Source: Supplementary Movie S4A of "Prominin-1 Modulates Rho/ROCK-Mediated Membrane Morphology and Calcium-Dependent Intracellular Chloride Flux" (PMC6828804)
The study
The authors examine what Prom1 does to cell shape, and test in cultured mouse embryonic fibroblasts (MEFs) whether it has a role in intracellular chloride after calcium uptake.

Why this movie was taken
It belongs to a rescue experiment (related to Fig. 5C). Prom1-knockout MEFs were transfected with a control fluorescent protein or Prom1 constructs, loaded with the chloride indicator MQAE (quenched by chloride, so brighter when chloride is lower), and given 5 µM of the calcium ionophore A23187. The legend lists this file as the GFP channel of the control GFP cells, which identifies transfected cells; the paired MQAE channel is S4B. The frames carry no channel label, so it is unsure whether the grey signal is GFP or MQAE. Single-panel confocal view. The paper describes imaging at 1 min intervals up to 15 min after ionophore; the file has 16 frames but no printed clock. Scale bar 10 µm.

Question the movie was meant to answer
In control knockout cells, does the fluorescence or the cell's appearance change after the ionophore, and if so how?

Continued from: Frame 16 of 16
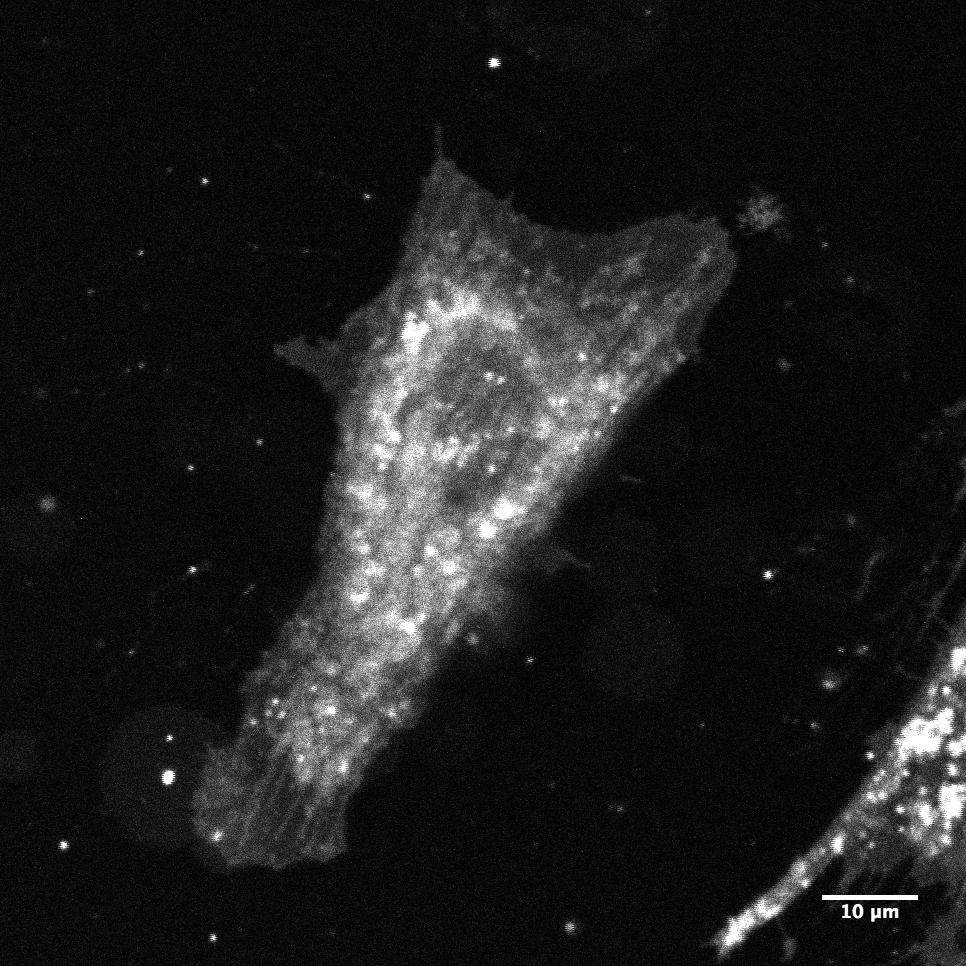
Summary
Fibroblasts usually hold chloride above equilibrium, so calcium entering through A23187 could open chloride channels and let it leave, raising MQAE. Calcium can also drive contraction or organelle remodelling. The companion file shows the same cell with GFP in its nucleus, so the signal here is MQAE and the two files were evidently exchanged. Times assume 1 min per frame from frame 1; ionophore addition is not marked, but a brief disturbance at 1–2 min, echoed in other recordings, probably marks it.

At 0 min the Prom1-knockout cell is spread, with finely mottled cytoplasm and a dark nucleus. It dims by 2 min, partly from focus, then by 3 min jumps to about 2.2 times its starting brightness. Between 4 and 5 min it spreads thin sheets that add about 10% to its area. From 5 to 8 min its organelles rearrange into separate granules, which then stay in place. From 7 to 11 min body and sheets brighten together by about a third, to a peak near 2.8 times the start. The signal then slips and fluctuates, ending at 15 min about 2.5 times the start. The anchors hold throughout, without rounding, sustained contraction or detachment.

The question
Yes, the control knockout cell changes: MQAE rises in two steps, at frame 4 and over frames 8 to 12, and the cell spreads and becomes granular (compare frames 1, 4, 6, 8, 12 and 16). The rises are not mainly focus: established substrate specks gain little in the first and at most about a tenth in the second, the thin sheets gain as much as the body in the second, and the GFP-negative neighbour rises too. GFP in the same cell falls over the movie, so bleed-through is no explanation. Lower chloride is the expected reading and would not need Prom1. Ionophore fluorescence, dye redistribution and the lack of a calibration or vehicle control prevent firm conclusions. The Prom1 comparison is only suggestive: in the companion recordings the Prom1-rescued and wild-type cells mostly keep brightening to the end, while this cell and another knockout peak and slip back. These are single fields, and the rescued cell saturates, so sizes cannot be compared.

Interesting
First, the internal pattern changes most from frame to frame between frames 5 and 8, then freezes, with several granules over and beside the nucleus keeping their places to frame 16. Rounded mitochondria stalled by calcium, or lysosomes collecting dye, would fit. In MEFs calcium is reported to change mitochondrial shape within minutes through Miro1 (PMC7044169, citing earlier work). Similar granules appear in the wild-type recording, so they do not depend on losing Prom1. I am moderately sure of the change but not of their identity. MitoTracker and LysoTracker, z-stacks and calcium-free medium would test this.

Second, bright specks appear on the substrate away from cells between frames 1 and 12. They may be precipitated dye or ionophore, or settled debris. A23187 is itself fluorescent under ultraviolet excitation and enters membranes, so it could add to cellular brightening. This is speculative; unloaded cells given A23187, or non-fluorescent 4-bromo-A23187, would test it.

Third, the knockout cell spreads in about one minute, between frames 5 and 6, after showing small GFP-filled knobs at the tail; a thin corner spike and parallel tail streaks follow and persist. This suggests small blebs giving way to lamellae, then actin bundles and a retraction fibre held by firm adhesions. Confidence is high for the spreading, low for calcium as its cause. LifeAct and paxillin imaging, with Rac inhibition or blebbistatin, would test it.

